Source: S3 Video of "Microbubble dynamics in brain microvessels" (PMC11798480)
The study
The authors perfuse juvenile wild-type Wistar rats (postnatal day 5-15), shortly after death, with a concentrated mix of SonoVue microbubbles and a dye (Evans Blue or Blue India Ink), cut acute 250-µm cortical brain slices, and film single microbubbles inside small vessels with high-speed microscopy while applying ultrasound pulses like those used to open the blood-brain barrier.

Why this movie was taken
It is one of the microsecond-scale recordings of bubbles confined in a microvessel. Two microbubbles in one microvessel are exposed to a single ultrasound pulse (1 MHz, peak-negative pressure 0.8 MPa, 15 cycles, so about 15 µs). One greyscale panel, transmitted light from 10-ns laser pulses, 60x water-dipping lens; no fluorescent marker. Filmed at 10 million frames per second (0.1 µs per frame), 256 frames; the printed clock runs from 0.1 to 25.6 µs. The exact frame at which the pulse reaches the bubbles is not stated. A white scale bar is shown, but its length is not given.

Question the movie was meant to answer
How do the size, shape and position of two neighbouring microbubbles in a brain microvessel behave over the recording, relative to the ultrasound pulse and to each other?

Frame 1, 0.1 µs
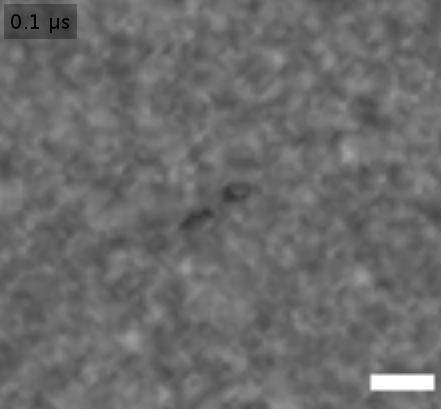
The system is a small cortical blood vessel in a rat brain slice, with two SonoVue microbubbles lodged in its lumen. Each bubble is a sulphur hexafluoride gas core in a thin phospholipid shell. In life, the endothelium around such a lumen, sealed by tight junctions and backed by basement membrane, pericytes and astrocyte endfeet, forms the blood-brain barrier. Here the tissue is post-mortem and there is no heart-driven flow, so any movement within microseconds will be passive mechanics, not a cellular response.

The ultrasound pulse should make the compressible gas expand during low pressure and shrink during high pressure, roughly once per microsecond. In other work, such oscillation pushes and pulls on the vessel wall, and neighbouring bubbles can attract each other. The experiment tests how confinement and a close neighbour shape this motion.

At 0.1 µs the two bubbles are small and separate, their gas dark because it refracts light away. One is compact with a paler centre; the other is elongated along the line joining them, which probably follows the vessel axis and may reflect squeezing by the wall. The wall itself cannot be resolved against the neuropil. The bubbles are probably still at rest, but one frame cannot show whether the pulse has arrived.

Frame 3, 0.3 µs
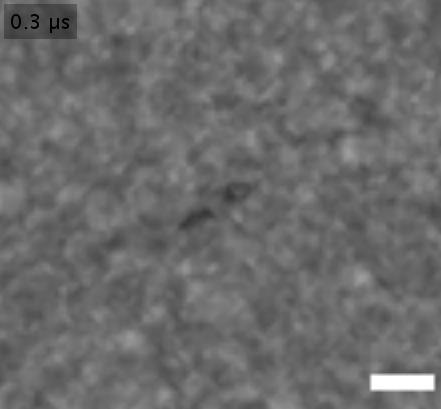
The two microbubbles show no clear response yet: each keeps its place in the vessel, its size and its gap to the neighbour from 0.1 to 0.3 µs. The outline of the elongated bubble looks slightly smoother and the compact one slightly more angular, but the speckle in the surrounding neuropil changes just as much between laser pulses, so neither counts as deformation.

This interval is only a fifth of a 1 MHz cycle. A gas core driven at full pressure could already swell or shrink noticeably in that time, so the steadiness fits bubbles that the pulse has not yet reached, or has only begun to reach. A slow part of the cycle, near a turning point in bubble size, would look the same over so short a time. The elongated shape persists without visible driving, which suggests, but does not prove, that it is a resting shape imposed by the narrow lumen.

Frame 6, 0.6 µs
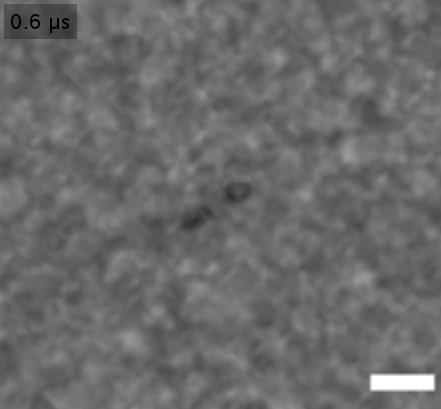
Both microbubbles are beginning a modest expansion, probably because the first low-pressure part of the pulse has reached the vessel. From 0.4 to 0.6 µs the two dark gas cores grow together: the elongated bubble broadens across its long axis, and the compact one gains a fuller, more even rim around its pale centre. The projected dark area of each is larger at 0.6 than at 0.3 µs by roughly a quarter to two fifths. The change lasts over successive frames and occurs in both bubbles at once, which speckle between laser pulses should not do; neuropil elsewhere varies several times less.

The swelling is small, as expected if the pressure is still ramping up or the lipid shell and surrounding fluid resist the first stretch. The bubbles keep their places and the distance between their centres, so no mutual attraction shows yet. That is unsurprising, because attraction between pulsating neighbours should build over repeated cycles. The elongated bubble gains mainly in width, so the lumen does not hold its sides rigidly at this size.

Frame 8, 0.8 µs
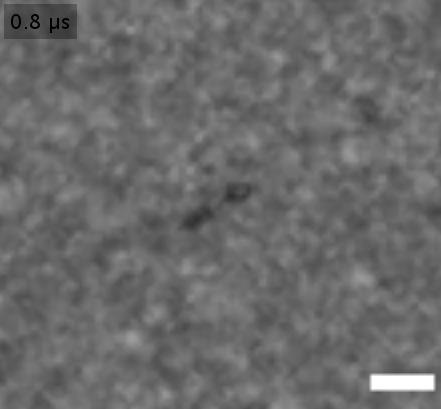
The two microbubbles hold their modest first expansion, near its turning point. From 0.6 to 0.8 µs both gas cores stay larger than in the first three frames; the compact one is fullest at about 0.7 µs, and both have begun to fade slightly by 0.8 µs. The compact bubble's rim turns boxier and the elongated one looks more evenly dark, but such outline details are within speckle.

This plateau fits the gas passing from expansion to contraction as the local pressure turns, and the two bubbles do so together, as expected if they sit in the same field. It is not a resting baseline: that is seen only in the first 0.3 µs.

The bubble centres and their separation hold. A faint darker streak now lies in the gap, but it is no stronger than patches elsewhere in the neuropil, so it is not evidence of contact or of a gas bridge.

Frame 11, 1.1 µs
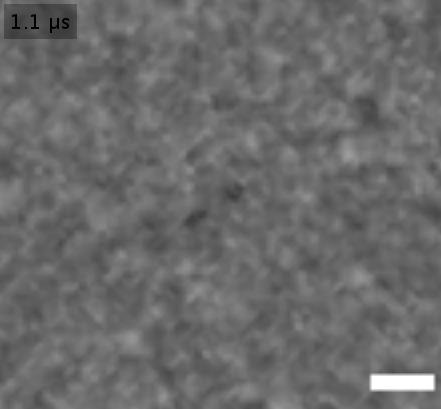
Both microbubbles are now being compressed, completing their first response to the ultrasound. Between 0.8 and 0.9 µs the two gas cores shrink together, well below the size they had in the first frames; they are smallest at 1.0 µs, when the elongated one is only a faint sliver, and by 1.1 µs both have partly regrown. Speckle is unlikely to shrink both bubbles over successive frames while fixed features in the neuropil persist. A fall and rebound within 0.3 µs fits the high-pressure part of a 1 MHz cycle squeezing the gas after its modest expansion at 0.4 to 0.8 µs.

The elongated bubble still lies along the same axis as it shrinks, so the gas probably follows the lumen. The clear space between the bubbles widens because they are smaller, mainly as the elongated one draws back its near end; their centres stay the same distance apart, so this is not evidence of repulsion. Their matched timing suggests a shared pressure field.

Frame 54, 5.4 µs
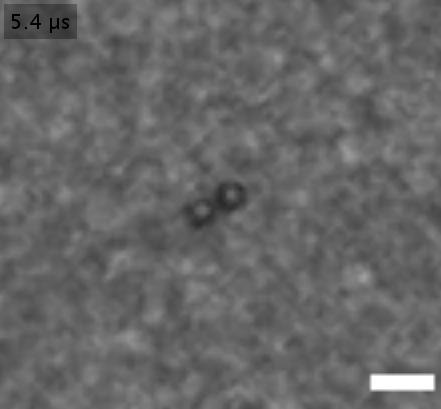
Both microbubbles are now driven hard by the pulse, and their swelling builds from cycle to cycle. The gas cores reach maxima near 1.6, 2.6, 3.6 and 4.7 µs, each larger than the one before, though the last gain is small. Each growth takes several tenths of a microsecond, whereas collapse is abrupt: between 4.8 and 4.9 µs both crash to barely visible specks. This asymmetry suggests the inertia of inrushing fluid. By 5.4 µs both are mid-growth again, so the gas was not lost.

From about 2.6 µs the bubbles' dark rims meet at maximum. Both stretch along their common line, probably because the lumen gives more room along its axis; mutual interaction could contribute. They part after every collapse, so they have not merged.

Their centres draw closer, mainly as the initially elongated bubble moves: at collapse the spacing is nearly unchanged to 3.1 µs, then falls to about two thirds by 5.1 µs. This fits acoustic attraction (secondary Bjerknes force), which pulls bubbles oscillating in step together in vessel-mimicking channels [PMC13264341]. That bubble now regrows as a rounder ring, so the idea that the lumen imposed its resting shape looks weaker.

A third, faint gas body probably pulses on the same rhythm farther along the vessel, beyond the initially elongated bubble; it blurs into the speckle when small.

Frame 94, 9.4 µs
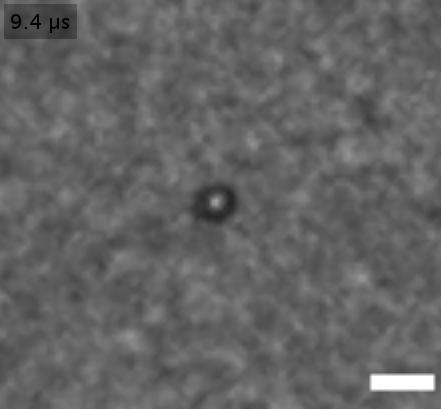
The two microbubbles coalesce into a single gas body during the collapse at 5.8 to 6.0 µs. At the 5.7 µs maximum they are still two lobes with a dark partition between them; at 5.9 µs the gas is one faint streak along their common line, and at 6.0 µs it is one small ring midway between the two former sites. Two cores had parted after every earlier collapse, but now none do, including at 7.0, 8.0 and 9.0 to 9.1 µs. Attraction and repeated pressing probably thinned the fluid film between the lipid shells until it ruptured; the rupture itself is not resolved, and overlap in depth cannot be fully excluded.

The merged bubble still grows gradually and collapses within about 0.2 µs. It is nearly round when small but stretches along the old common line when large. At 6.7 µs it keeps a two-lobed outline and is about one and a half times as long as wide; by 8.7 µs the waist has almost gone and the ratio is about 1.3, because it becomes wider while its length stays the same. This fading suggests part of the stretch is left over from fusion. Sideways confinement by the vessel wall may add to it, but if so the bubble gains room sideways with each cycle.

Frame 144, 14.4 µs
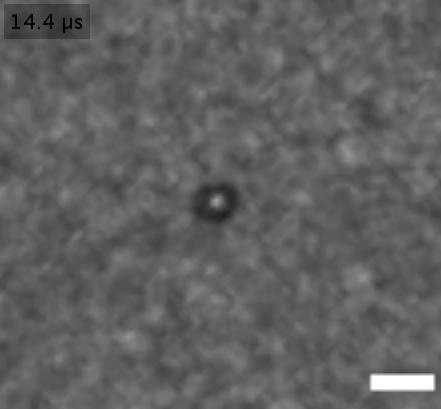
The merged microbubble is locked to the pulse, repeating its cycle once per microsecond while its shape slowly changes. It is smallest near 14.1 µs, five drive periods after its minimum at 9.0 to 9.1 µs, and by 14.4 µs it has regrown to about the size it had at 9.4 µs, or slightly larger. Five violent collapses therefore cause no obvious decline in its swelling. It stays a single body through each minimum, which strengthens the case for coalescence.

The bubble keeps its place in the vessel, as expected without a close neighbour to attract it. It is round early in growth, stretches along the old common line near maximum, and looks more elongated still at 13.9 µs, midway through collapse. At its maxima, however, the stretch is fading: its length is nearly constant from 9.7 to 13.7 µs while its width grows by about a tenth, bringing the length from roughly 1.3 to below 1.2 times the width. Fading shape memory from fusion would do this. So would a wall or surrounding tissue that yields sideways under repeated pushing. A rigid sideways limit fits less well. Flattening during collapse may reflect fluid and wall recoiling inward, but the endothelium is not resolved, so wall strain or barrier damage cannot be judged.

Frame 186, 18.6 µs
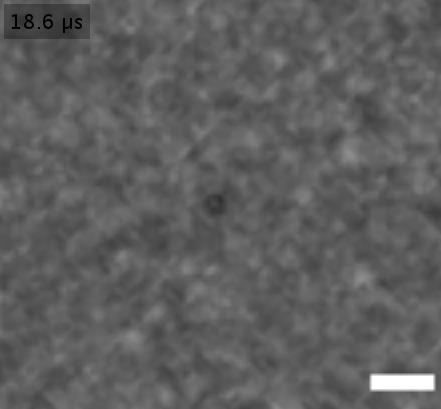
The pulse ends in this interval and the merged microbubble runs down to a small, nearly round body. It swells fully at 14.7 µs, a little less at 15.7 µs, and only weakly at 16.5 to 16.6 µs, then collapses to a barely visible speck at 16.8 µs. Small rebounds follow near 17.3 to 17.4 and 18.4 µs. About fifteen large swellings, from 1.6 to 15.7 µs, fit a 15-cycle pulse that arrived within the first microsecond. Fluid viscosity, the vessel wall and any remaining lipid shell probably damp the motion once the drive stops.

The last large swelling at 15.7 µs is close to round, so the stretch along the old common line had mostly faded while the bubble was still large; wall confinement is not needed to explain its round shape now.

A single bubble remains in place and no second core reappears at rest, which supports coalescence. It looks smaller than either original bubble, so some gas was probably lost from the pair, by acoustic dissolution or shedding of fragments, although focus can change apparent size. The faint third gas body last swells near 15.5 µs and is not detectable afterwards.

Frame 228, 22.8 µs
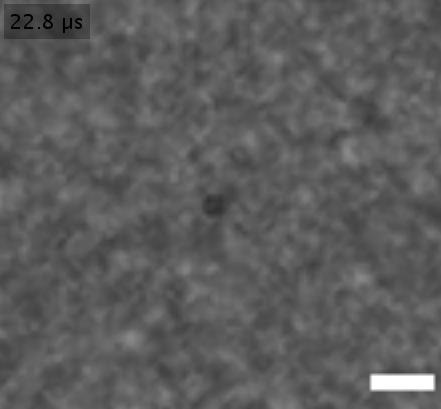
The merged microbubble is quiet but not completely still: its gas core keeps a faint beat of about one per microsecond. From 18.6 to 22.8 µs it neither swells broadly nor collapses, yet its darkness rises and falls close to the drive period, more strongly than in any of the neuropil patches compared with it. The smaller, fainter look near 22.2 µs and the fuller look from 22.5 µs are one such beat. Free ringing should have died away by now, so weak residual pressure, such as an echo or the tail of the transducer, is a likely driver.

Apart from this, the gas core keeps its place, its nearly round shape and about the size it had at 18.6 µs. Gas dissolution into plasma normally takes far longer than the 4 µs between these views, so this steadiness says little about whether the lipid shell still coats the bubble. No second core has reappeared, as expected if coalescence is permanent. The vessel wall is still unresolved, so the near-absence of motion cannot show whether the endothelium survived the pulse intact.

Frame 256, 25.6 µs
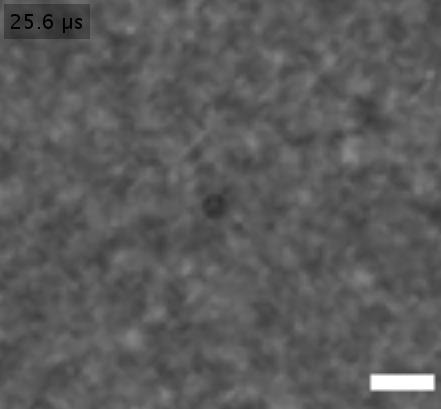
The merged microbubble ends the recording small and single, still responding faintly about once per microsecond. Between 22.8 and 25.6 µs its gas core stays nearly round and in place, without broad swelling or collapse, but it beats near the drive period: fainter from 24.9 to 25.3 µs and fuller by 25.5 to 25.6 µs. The beat is at least as strong as in the previous interval, which free ringing of a damped bubble would not give, so weak residual pressure, perhaps an echo, is more likely. It is a small fraction of the motion during the pulse.

The swelling and stretching were reversible, while the pair's number, position and amount of visible gas did not recover: no second core reappears, and the remaining core looks smaller than either original bubble. This fits lasting coalescence after mutual attraction, held by surface tension, with some gas probably lost during the pulse. A focus change or a thinner optical rim could exaggerate the size difference, and loss of one bubble's gas rather than fusion remains less likely but possible. The wall is still unresolved, and microseconds are too short to show dye leakage, so barrier opening cannot be judged here.

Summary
Gas-filled, lipid-shelled microbubbles convert ultrasound pressure into motion against the vessel wall. Their gas swells at low pressure and collapses at high pressure. The tissue is post-mortem and the scale is microseconds, so this motion is passive mechanics.

Two separate bubbles rested until about 0.3 µs, expanded modestly at 0.4–0.8 µs and collapsed at 1.0 µs. They then pulsated about once per microsecond, growing slowly and collapsing abruptly, with swelling that built over the first few cycles. Their rims met at maximum from 2.6 µs, and their centres drew together, consistent with acoustic attraction. They fused during the collapse at 5.8–6.0 µs: two lobes became one streak, then one ring midway between the former sites.

The merged bubble repeated large cycles until about 15.8 µs. Its stretch along the old common line faded as it grew wider at constant length. One weak cycle ended near 16.8 µs, when driving had largely stopped. A single, nearly round bubble, smaller than either original, then stayed through 25.6 µs with a faint beat of about one per microsecond.

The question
The movie answers this clearly for number, position and timing, and partly for shape and wall effects. Both bubbles oscillated with the drive and in step with each other (0.4–5.7 µs), and they approached before becoming one body midway between them (5.8–6.0 µs). The merged bubble kept its place, and large oscillation stopped with the pulse (after about 16 µs). Stretching reversed, but bubble number and apparent gas content did not recover. Overlap in depth or loss of one bubble's gas remains possible. A third, faint gas body farther along the vessel probably pulsed on the same rhythm until about 15.5 µs. The wall is unresolved, so confinement is inferred and barrier opening cannot be judged.

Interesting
1. Fusion took only about six cycles. Coalescence could shift the load on the endothelium from two sites to one larger source. I am fairly confident of fusion, but not of its effect on the wall. Test by varying bubble spacing, labelling the endothelium and mapping dye leakage afterwards.

2. From 6.7 to 14.7 µs the merged bubble's maximum length hardly changed while its width grew by about a third. Shape memory from fusion may have faded, or the wall and tissue may have yielded sideways. Confidence in the trend is good, in either cause low. Test by fusing free bubbles, and in vessels of different diameter or pericyte coverage with the wall labelled.

3. The resting bubble after the pulse looks smaller than either bubble before it, so part of the gas was probably lost although the bubbles fused. Acoustic dissolution or fragments could explain this; a focus change could exaggerate it. Confidence is moderate. Test with calibrated diameters, other gases and a search for fragments along the vessel.

4. The bubble kept a faint beat near 1 MHz to the end, when the pulse should have been over. A weak echo or transducer tail is likely. Confidence is good for the beat, low for the cause. Test with a hydrophone at the slice.

